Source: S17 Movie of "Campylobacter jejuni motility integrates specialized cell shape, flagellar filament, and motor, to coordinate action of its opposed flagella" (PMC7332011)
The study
The authors label the flagellar filaments of C. jejuni 81-176, a bacterium with one flagellum at each pole, and film swimming cells by high-speed fluorescence microscopy to learn how the two opposed flagella are used. The normal filament has a short cell-proximal part made of the flagellin FlaB and a longer distal part made of FlaA.

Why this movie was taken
It is part of testing what each flagellin contributes. The cells are a mutant whose filaments are made only of FlaB carrying a cysteine (S398C) for dye labelling; this allele labels rather poorly. Filaments are green (DyLight 488 maleimide); cell bodies are red to orange (FM 4-64 membrane stain). The text indicates high-viscosity medium; the exact methylcellulose concentration is not given for this movie. Two panels show places in the same sample chamber: left, the middle; right, near the double-sided tape at its edge. Whole image 31.2 × 26.0 µm (about 65 nm per pixel); 250 frames covering 1.25 s, so about 5 ms per frame. No printed clock or scale bar.

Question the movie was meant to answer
How do cells with all-FlaB filaments swim, how are the filaments arranged relative to the cell body, and does either depend on position in the chamber?

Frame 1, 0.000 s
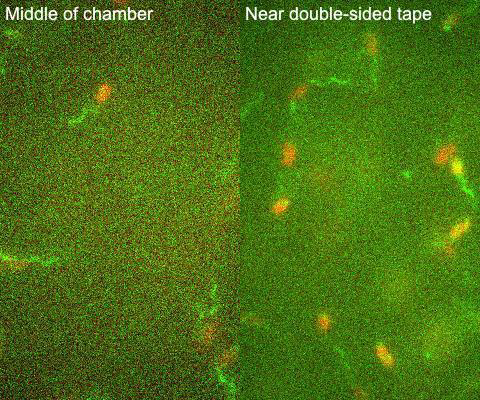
Campylobacter jejuni drives itself with a rotary motor at each pole, each turning a helical filament through the medium. From other work, in normal swimming the lagging filament pushes from behind while the leading one folds back and wraps around the body, so that two opposed propellers thrust the same way; reversal requires the poles to swap roles. Wrapping demands a filament that can bend back under viscous load. Here the usual FlaB base and FlaA remainder are replaced by FlaB throughout, which probably alters filament stiffness or shape. The test is whether such filaments still wrap and propel the cell, and whether nearness to the tape matters.

At the start, several cells hold filaments clear of the body. In mid-chamber, one cell has a wavy filament about 2 µm long projecting from one pole. Near the tape, another carries a long filament off one pole and a short labelled stretch at the other, suggesting that both are unwrapped. Other bodies show no resolvable filament, which weak labelling or defocus could explain as readily as loss. Filament dye overlaps some bodies, but that alone cannot establish wrapping. Neither rotation nor swimming can be judged from one frame.

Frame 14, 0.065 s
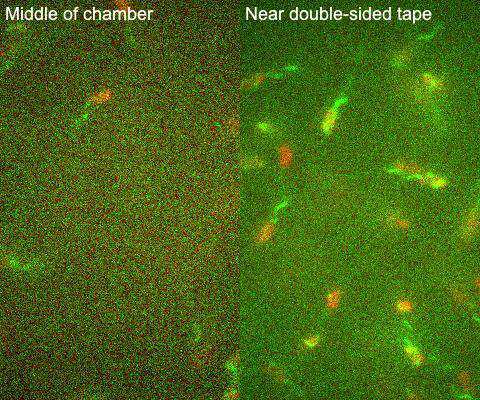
Near the tape, the cells are now clearly swimming, so filaments made only of FlaB can propel the cell. Three cells travel about 60–80 µm/s, each body leading and a wavy filament trailing from the rear pole, as expected if the lagging motor pushes. Flagellin dye also covers these bodies, which fits a leading filament wrapped around them; body outlines alone cannot exclude overlap, and no helical turns are resolved. One body that seemed bare at the start moves more slowly, near 30–40 µm/s, and now shows a trailing filament, so its filament was there but defocused or weakly visible. A few neighbours barely move.

In mid-chamber, the filament-bearing cell only tilts and stays within a few tenths of a micrometre, its filament still extended. Its motors may be turning slowly or stopped, or thrust from a second, unseen filament may cancel the first; standing still cannot tell these apart. The shared genotype points to local conditions: perhaps more oxygen near the tape sustains the proton motive force, though surface attachment could also hold cells still.

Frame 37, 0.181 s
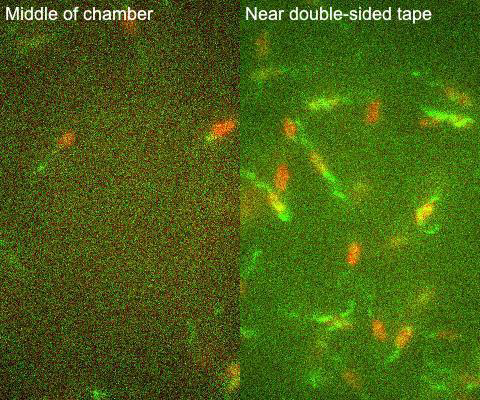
Mid-chamber, the tracked cell is now swimming with an unwrapped filament ahead of it. Its body advances steadily at about 30 µm/s toward the filament-bearing pole, while nearby objects stay put, which argues against bulk flow. That filament may be pulling, or it may be carried forward by an unseen filament at the rear pole; wrapping is evidently not required for this run.

Near the tape, the central cell lets its front filament come off the body. Its forward run slows, a knot of flagellin dye appears at the leading pole by 0.105 s, and by 0.161–0.181 s this opens into an extended filament, with the rear one still visible. This supports the earlier inference that front filaments had been wrapped, and suggests that FlaB wrapping is reversible, probably triggered by a change in motor rotation. The cell then moves toward the freed filament at roughly 60–75 µm/s, although a passing neighbour may have nudged it. A fast run is therefore possible with a filament unwrapped ahead.

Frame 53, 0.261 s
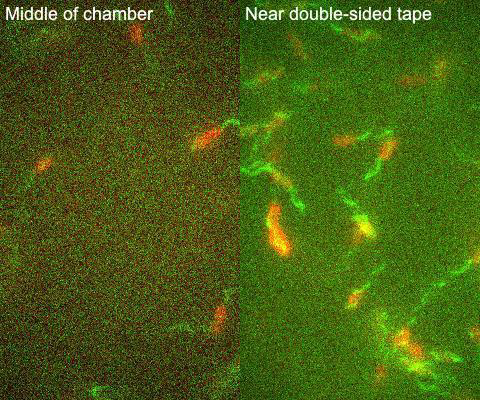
Near the tape, cells are switching filaments on and off the body in both directions within tens of milliseconds, so FlaB-only filaments very probably wrap. The central cell that freed its front filament now recovers it: the filament shortens from about 0.196 s and is gone by 0.236 s as flagellin dye brightens over the body, while the cell keeps advancing at about 60 µm/s with its other filament trailing. A neighbour starts with a curl of filament at its front pole, which disappears by 0.196 s; it then runs at about 90 µm/s with a dyed body and straight trailing filament, probably because both propellers now push together.

Another cell does the opposite. Its polar knot opens into an extended filament, leaving both filaments free, and its body stalls and drifts back about 1 µm, as expected if opposed thrusts nearly cancel.

Mid-chamber, the tracked cell keeps near 30 µm/s behind its unwrapped filament until about 0.246 s, then slows almost to a stop with that filament still out. A second cell creeps at roughly 15 µm/s. The slower swimming fits lower motor power there, but oxygen remains a guess.

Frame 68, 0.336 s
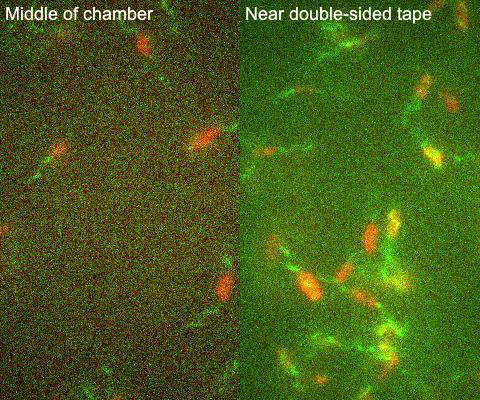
Cells reverse in both places, but only near the tape does the reversal follow an unwrapping. There, the cell whose polar knot opened now backs up at roughly 70 µm/s until it leaves view at about 0.30 s, the freed filament trailing from what was its front pole. That filament probably now pushes; crowding hides whether the old rear one wraps.

Mid-chamber, the tracked cell stalls near 0.27 s and retraces its path at about 20 µm/s. Its one visible filament stays fully extended from the same pole, so it changes from leading to trailing without ever wrapping. A motor switching rotation could do this, or a change in the balance with an unseen second filament. Another cell climbs at about 25 µm/s with filaments out at both poles; a larger one barely moves.

Other cells near the tape run at 60–90 µm/s with a filament behind. One of them meets a larger cell at about 0.321 s, with filament visible ahead of it, then halts and slips back roughly 0.5 µm. Opposed thrust is likely, although the front filament could belong to the larger cell.

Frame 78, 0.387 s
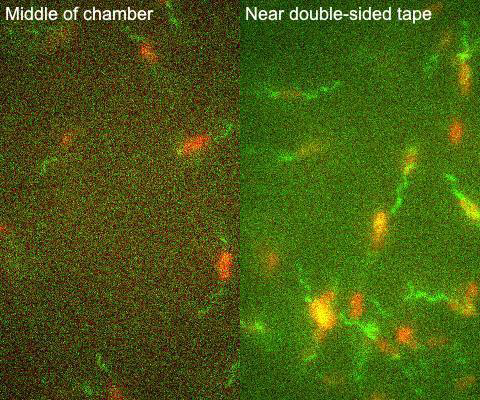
Near the tape, most cells are in sustained runs: five bodies, each leading a trailing filament, cover about 4 µm at roughly 65–90 µm/s, without a visible reversal. Flagellin dye coats several, consistent with a wrapped leading filament, but one runs equally fast with little dye on its body, so weak labelling makes body dye an unreliable readout of wrapping. Around the larger central cell, at least two neighbours converge and overlap it; its sudden brightening is therefore overlap, not wrapping.

The exception near the tape holds filaments out from both poles and drifts only about 17 µm/s, again as expected if their thrusts oppose. Mid-chamber, two cells with both filaments extended make about 15 and 25 µm/s. The cell that reversed, with only a trailing filament visible, reaches just 18 µm/s, no faster than these. Arrangement thus does not order speed within mid-chamber, and motor output is probably lower there. Perhaps weaker torque also fails to wrap FlaB filaments.

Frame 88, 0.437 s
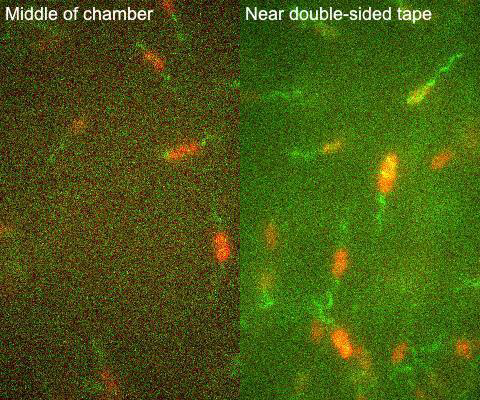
Near the tape, the central cell gives the most direct sign yet that an all-FlaB filament wraps: slanted bands of flagellin dye cross its body, clearest around 0.427 s, as expected for a helix wound around it. It runs at about 70 µm/s throughout. Its rear filament becomes visible only from 0.422 s, probably by coming into focus, since the body sharpens too. Another cell enters with a dye-coated body and a straight trailing filament, at nearly 80 µm/s.

The bright cluster separates into several bodies, confirming overlap. One leaves at about 80 µm/s with a filament still extended ahead and apparently another behind. This weakens my link between an unwrapped front filament and stalling: such a filament need not cancel the rear push, perhaps because its motor turns slowly or idles.

Mid-chamber, cells still make only about 15–25 µm/s, including ones with both filaments extended. Filament arrangement alone therefore does not explain the difference, favouring weaker motors there.

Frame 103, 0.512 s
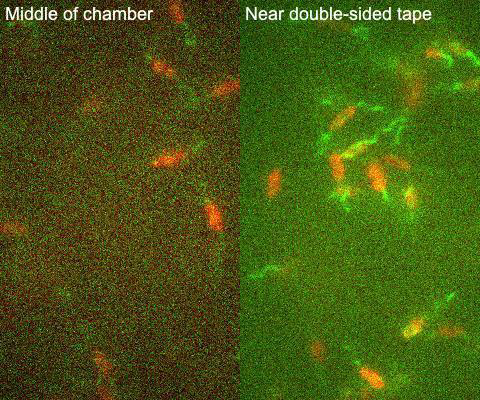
Near the tape, filament release is again tied to a change in movement, but an extended front filament does not by itself stop a cell. One small cell advances at about 30 µm/s with dye over its body and a filament trailing. At 0.487 s a stub of filament appears at its front pole, and by 0.512 s this is fully extended while the body slows and begins to drift sideways. Its leading filament has probably just unwrapped, although close neighbours may contribute.

A nearby cell shows the opposite: it covers over 6 µm at about 85 µm/s, with filaments clearly out at both poles through 0.472 s. Its front motor may idle, leaving that filament as passive drag. Alternatively both motors turn and the filaments differ in length or shape, the explanation the study's authors favour for unwrapped cells of a mutant lacking CheY. These frames cannot separate the two.

The banded central cell and an oncoming dye-coated one pass at 70–75 µm/s each, without stopping.

Mid-chamber, cells still make only 10–27 µm/s, several with filaments out at both poles, maintaining the location difference.

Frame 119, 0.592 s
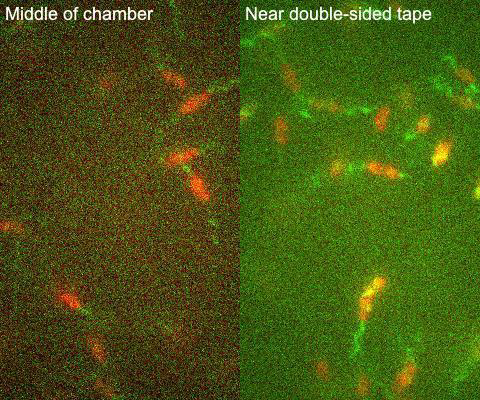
Near the tape, an all-FlaB filament again appears to wrap a cell that is running fast. A cell arriving from below travels at about 80–90 µm/s from 0.537 s, its long filament trailing almost straight. By 0.577–0.592 s flagellin dye lies in broken bands over the leading two-thirds of its body and spares the rear, as expected of a leading filament wound back from the front pole. A nearby cell covers over 6 µm at about 80 µm/s, also with a trailing filament.

That runner passes the pole of the cell with a recently freed front filament. The latter turns by roughly 50° but shifts only about 1 µm, one filament still extended, so it gains little net thrust. Contact or flow from its neighbour could have turned it, as could its own filaments. The bright central cluster also separates, confirming overlap again.

Mid-chamber, cells still make 10–30 µm/s. The quickest, near 28 µm/s, has a clear trailing filament but also one extended ahead, so its front propeller is not wrapped; opposed thrust could slow it as well as weaker motors.

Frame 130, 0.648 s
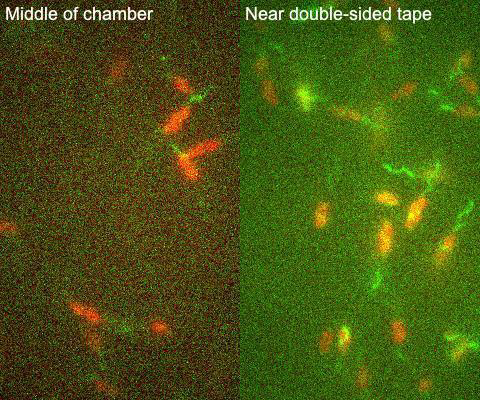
Near the tape, cells with all-FlaB filaments keep up fast runs driven from the rear. The banded cell continues at about 73 µm/s with its filament behind. Two oncoming cells reach roughly 75–80 µm/s, each leading a trailing filament; slanted dye bands again cross one body around 0.612–0.622 s, supporting wrapping. A horizontal swimmer's rear filament shows a clear helical waveform, and the cell accelerates from about 45 to 75 µm/s. A dye stub at its front pole disappears by 0.612 s, perhaps by wrapping, but it then overlaps a neighbour, which hides the outcome.

A nearby cell with filaments out at both poles makes only about 27 µm/s toward its leading one, consistent with partly opposed thrust. Another body appears round, then rod-shaped, as it probably rotates from end-on into the focal plane; measured speeds therefore miss movement in depth.

Mid-chamber, cells make about 12–30 µm/s. Several hold filaments out at both poles, including the one near 30 µm/s, whose trailing filament is matched by another ahead. The location difference persists, cause unresolved.

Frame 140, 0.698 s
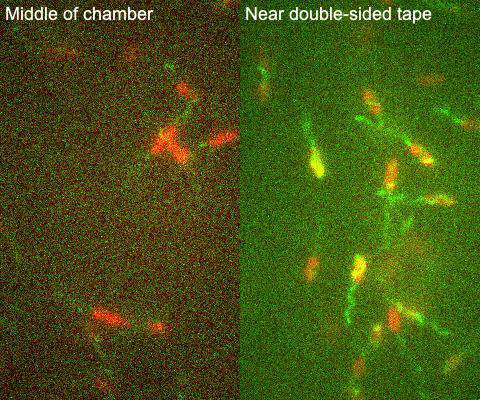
Near the tape, all-FlaB cells sustain fast, rear-driven runs. A strongly dye-coated cell swims toward the lower chamber at about 85 µm/s, and another swims the opposite way at about 90 µm/s. Both show a trailing filament, with body dye consistent with a wrapped leading one, though no turns are resolved. Two other runners cross at right angles around 0.663–0.673 s and keep about 80 and 70 µm/s, each trailing its filament. Their undisturbed paths suggest that they pass at different depths.

Two neighbours blur away body first while their trailing filaments stay visible slightly longer, so they are probably swimming out of the focal plane, not stopping.

One cell runs at about 50 µm/s, halts near 0.673 s, then slips back roughly 0.5 µm. Another filament-bearing cell seems to approach it, so the cause could be opposed thrust or disturbance by that neighbour.

Mid-chamber, swimmers reach about 19–34 µm/s. Two of the quickest carry a filament extended ahead, one of them with another clearly behind, so neither leading filament is wrapped; the location difference persists.

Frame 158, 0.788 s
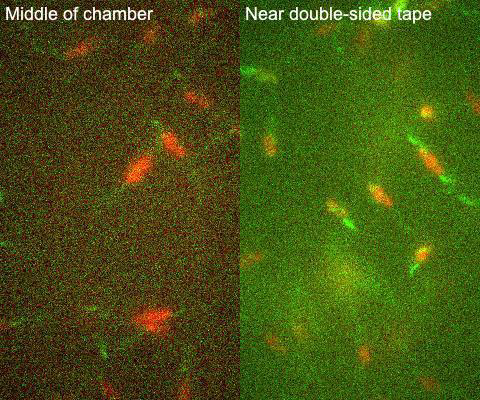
Near the tape, another all-FlaB cell completes a clear reversal, this time sharply enough in focus to watch its propellers change roles. It runs at about 80 µm/s with flagellin dye along its body, slows from about 0.728 s, halts near 0.743 s and backs up, reaching roughly 60 µm/s by 0.788 s. The body loses its dye while a filament extends from the formerly leading pole, now the rear, as expected if this filament unwraps and begins pushing. A passing neighbour's filament hides the start. The old rear filament looks shorter but still projects, so it is not yet visibly wrapped.

Other cells keep rear-driven runs at about 60–90 µm/s. Two strongly dye-coated runners blur while still advancing, so they are leaving focus, not stopping.

Mid-chamber, two overlapping bodies separate: one swims at about 25 µm/s, with filaments out at both poles, while the other barely shifts. The location difference persists, its cause unresolved.

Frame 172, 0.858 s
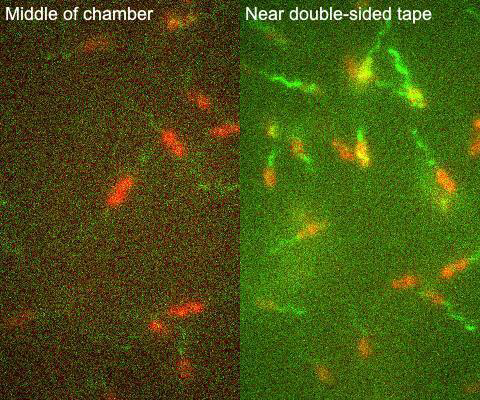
Near the tape, the all-FlaB cell that had just reversed does so again, about 75 ms later. It backs up at roughly 55 µm/s, stalls around 0.813–0.823 s with filaments out at both poles, then returns to its original direction at 65–80 µm/s. While it slows, flagellin dye brightens over the leading half of its body. By 0.848–0.858 s the filament at that pole, now the rear, trails fully extended. I suspect its filament began to wrap, failed, and resumed pushing after the motors switched back. The opposite filament is no longer seen, but without clear body dye I cannot call it wrapped.

Neighbours make rear-driven runs at about 65–80 µm/s. One dye-banded body turns from end-on into the focal plane, revealing its trailing filament.

Mid-chamber, swimmers reach about 15–30 µm/s and others hardly move; the bright lower cluster separates into two bodies. The location difference persists.

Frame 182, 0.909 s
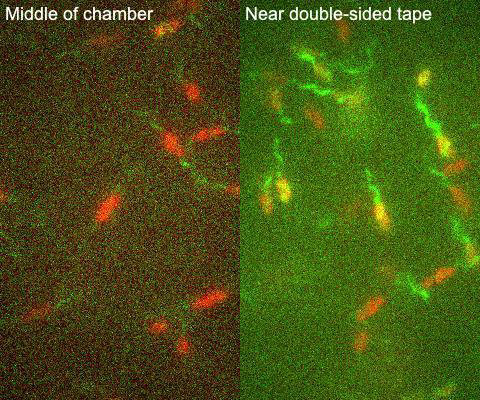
Near the tape, all-FlaB cells are still in fast, rear-driven runs, and no reversal is visible. The brightest dye-coated cell covers about 4 µm at roughly 80 µm/s; its trailing filament, a stub at first, is soon seen at full length, probably by coming into focus. A second runner makes about 70 µm/s with several helical waves resolved in its trailing filament, so the FlaB helix keeps its shape under thrust. Dye on both bodies fits wrapped leading filaments, without proving it. Another cell fades body first while its trailing filament stays visible, as if leaving the focal plane. Farther back, one filament bends into a broad arc, but overlap hides which cell owns it.

Mid-chamber, one slow cell reverses. It had crept along with a filament trailing; now it moves at roughly 10–15 µm/s toward that same filament, which stays extended, so the turn involves no visible wrapping or unwrapping. Another advances at about 27 µm/s with its filament ahead. Unwrapped leading filaments thus recur among these slow cells, consistent with too little motor torque to wrap FlaB, though cause and effect remain unproven.

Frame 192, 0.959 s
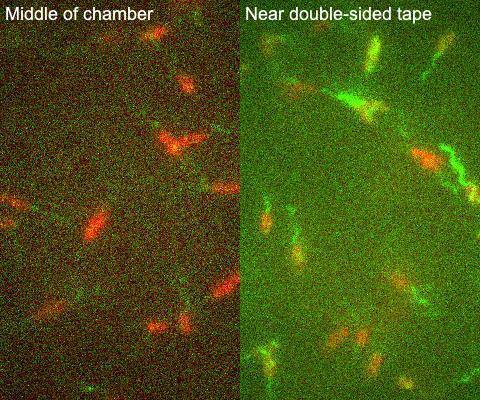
Near the tape, an all-FlaB cell runs at about 70 µm/s while one filament stays unwrapped ahead of it. Filament keeps projecting from the front pole of this strongly membrane-stained body as it passes a neighbour, and another appears behind by 0.959 s. Wrapping is thus not needed for fast swimming; its front filament is probably carried passively or opposes the rear push only weakly.

Another cell seems to wrap. The curved filament whose owner I could not assign probably belongs to a dye-coated body that emerges from the upper cluster at roughly 50–60 µm/s. Its filament points ahead until about 0.934 s, then vanishes as a compact, dye-covered body remains. Overlap hides the start, and no turns are resolved.

Two side-by-side cells with trailing filaments make about 85 and 28 µm/s, so speed varies even locally; the faster shows more body dye, consistent with wrapping. Mid-chamber, swimmers still reach only about 12–30 µm/s.

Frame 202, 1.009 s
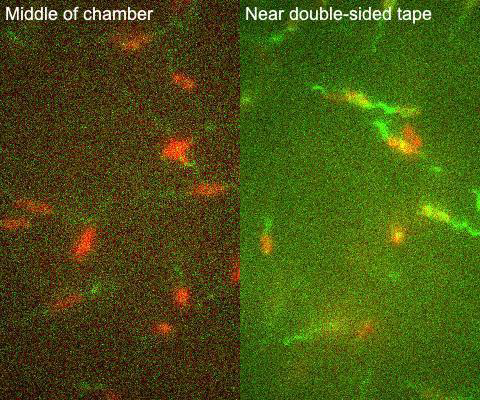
Near the tape, two all-FlaB swimmers meet head-on, and both thrust and motion change on contact or near-contact. The strongly membrane-stained cell with a filament ahead advances at about 60 µm/s until 0.974 s. After meeting an oncoming dye-coated cell around 0.984 s, it slows to roughly 25 µm/s and swings sideways. The oncoming cell continues at about 50 µm/s with its filament trailing, so obstruction by that neighbour explains the slowdown as well as a motor change would.

The compact body I read as a newly wrapped cell resolves into two bodies, each with a trailing filament; overlap may have caused that filament's disappearance, so the wrapping claim is weak. Another dye-coated cell enters at about 85 µm/s, filament behind.

Mid-chamber, cells make about 20–35 µm/s. Two keep moving toward a filament extended ahead, again showing that unwrapped leading filaments accompany slow swimming there. The cause remains unresolved.

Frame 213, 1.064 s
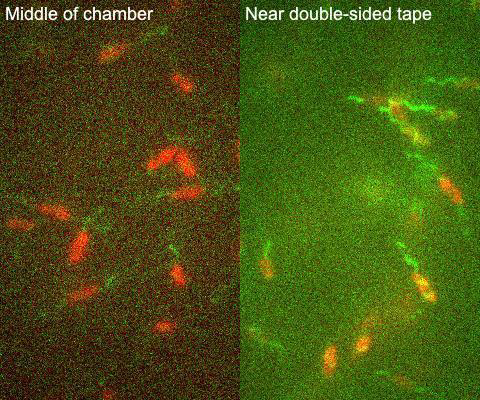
Near the tape, the all-FlaB cell that came through the head-on meeting speeds up to about 78 µm/s with filaments out at both poles. Its short front filament travels with it as it leaves its neighbour, so the filament belongs to this cell; again a rear motor can drive a fast run without front wrapping. The strongly membrane-stained cell it met stays slow, about 25 µm/s, even after they part. This weakens simple obstruction as the cause and makes a motor change more plausible, though another runner soon crosses it at about 80 µm/s.

A cell first seen end-on swings into the focal plane at about 70 µm/s, with a trailing filament and patchy, band-like dye on its body, which fits wrapping. A dye-coated runner fades body first as it leaves focus. One small cell with only a trailing filament visible makes just 27 µm/s, so speed varies even here.

Mid-chamber, swimmers make about 20–25 µm/s, at least two behind an extended leading filament, and the overlapping pair spreads into two bodies.

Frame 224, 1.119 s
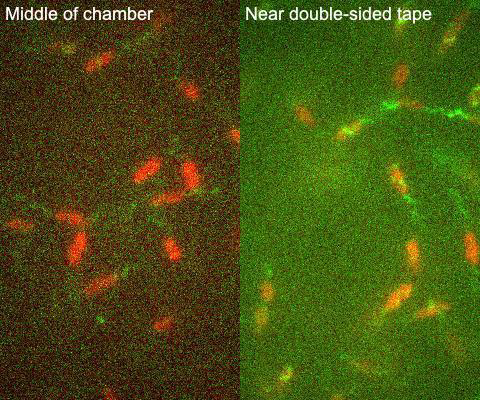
Near the tape, an all-FlaB cell again appears to run with one filament wrapped and the other pushing. A body first seen end-on swings into the focal plane, with an S-shaped band of flagellin dye crossing it at 1.084–1.109 s, as expected of a wound helix; its trailing filament then comes into view as it advances at roughly 60 µm/s. A second cell leaves the upper cluster at about 70 µm/s, also with striped body dye and a filament behind.

Wrapping is not the only route to speed: a strongly membrane-stained cell makes about 74 µm/s, trailing one filament, with a faint filament ahead at first. A fainter cell with bright filaments on both sides makes only about 40 µm/s, though its front one may be a neighbour's. The small cell remains slow, near 28 µm/s, with its filament trailing.

Mid-chamber, swimmers make about 18–31 µm/s, two of them toward a filament extended ahead, while others barely move. Two cells near the far edge are exceptions: flagellin dye covers the leading half of one body and most of another, with dye behind, so wrapping may occasionally occur there too, at only 20–30 µm/s.

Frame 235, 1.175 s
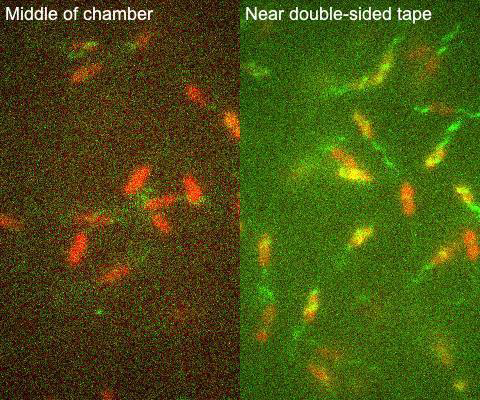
Near the tape, an all-FlaB cell reverses outright. The strongly membrane-stained runner with a filament trailing advances at about 70 µm/s, halts around 1.140–1.145 s, then retraces its path, regaining roughly 75 µm/s by 1.175 s. Its formerly rear filament, faint until 1.145 s, can no longer be made out. It may have wrapped as both motors switched rotation, but without clear body dye or a resolved new rear filament, that remains a guess.

Neighbours keep rear-driven runs. The S-banded cell makes about 75 µm/s with several helical waves in its trailing filament, and a brightly banded one about 85 µm/s, both fitting wrapped leading filaments. The fainter slow cell keeps filaments at both ends after its neighbours move away, so both are probably its own; at about 35 µm/s, it fits partly opposed thrust.

Mid-chamber, swimmers make about 10–33 µm/s, one still toward its extended leading filament, and another stays put. The difference between locations persists.

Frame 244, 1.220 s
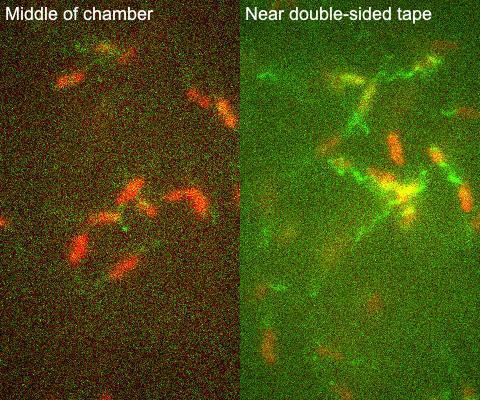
Near the tape, the all-FlaB cell that reversed holds its new direction at about 75 µm/s, so the reversal became a sustained run, not a brief recoil. Neither of its filaments can be resolved, so which one pushes, and whether the other has wrapped, stays unknown.

Its neighbours make rear-driven runs in several directions at about 70–95 µm/s. Three dye-coated ones converge and overlap, so the bright patch there shows crowding, not wrapping; one emerges on the far side at nearly 90 µm/s without stopping, probably at a different depth. Two more bodies cross above, and one leaves at about 90–95 µm/s, a wavy filament stretched behind it. The fainter cell keeps to about 35 µm/s with a filament trailing, still the local exception.

Mid-chamber, swimmers make about 15–30 µm/s, one toward a filament extended ahead, and another stays put. FlaB filaments therefore support swimming in both places, but speed depends on location. Lower motor power mid-chamber remains my preferred explanation; its cause is untested here.

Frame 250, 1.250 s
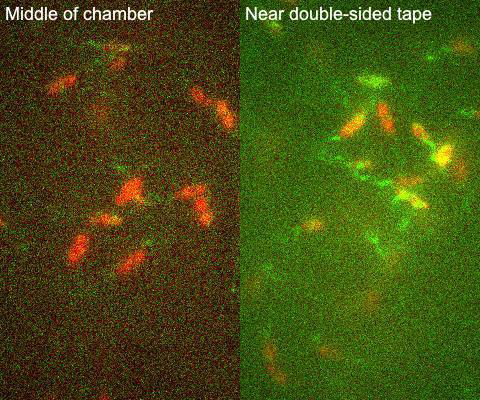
The all-FlaB cells end the movie swimming in both places, still fast near the tape and slow mid-chamber. Near the tape, the cell that reversed keeps its new course at about 70 µm/s, again without a resolvable filament, so its arrangement stays unknown. The crowded patch separates into at least two bodies: one runs at about 65 µm/s, and a dye-coated one emerges alongside. Most other runners make roughly 50–85 µm/s, several trailing filaments. A compact, strongly dye-coated body appears between two runners from 1.235 s without arriving along the plane, and another small round body lengthens as it swings into view; both probably swim up or down into focus.

Mid-chamber, swimmers make only about 18–31 µm/s and two hardly move. One still advances at about 20 µm/s toward an extended leading filament.

FlaB alone thus supports propulsion, reversal and, probably, wrapping. Both speed and arrangement go with position: near the tape, dye usually lies on the body and behind it, whereas mid-chamber a filament usually projects ahead of a sparsely dyed body. Exceptions in each place show that arrangement does not fix speed. Lower motor power, perhaps from less oxygen, remains a guess.

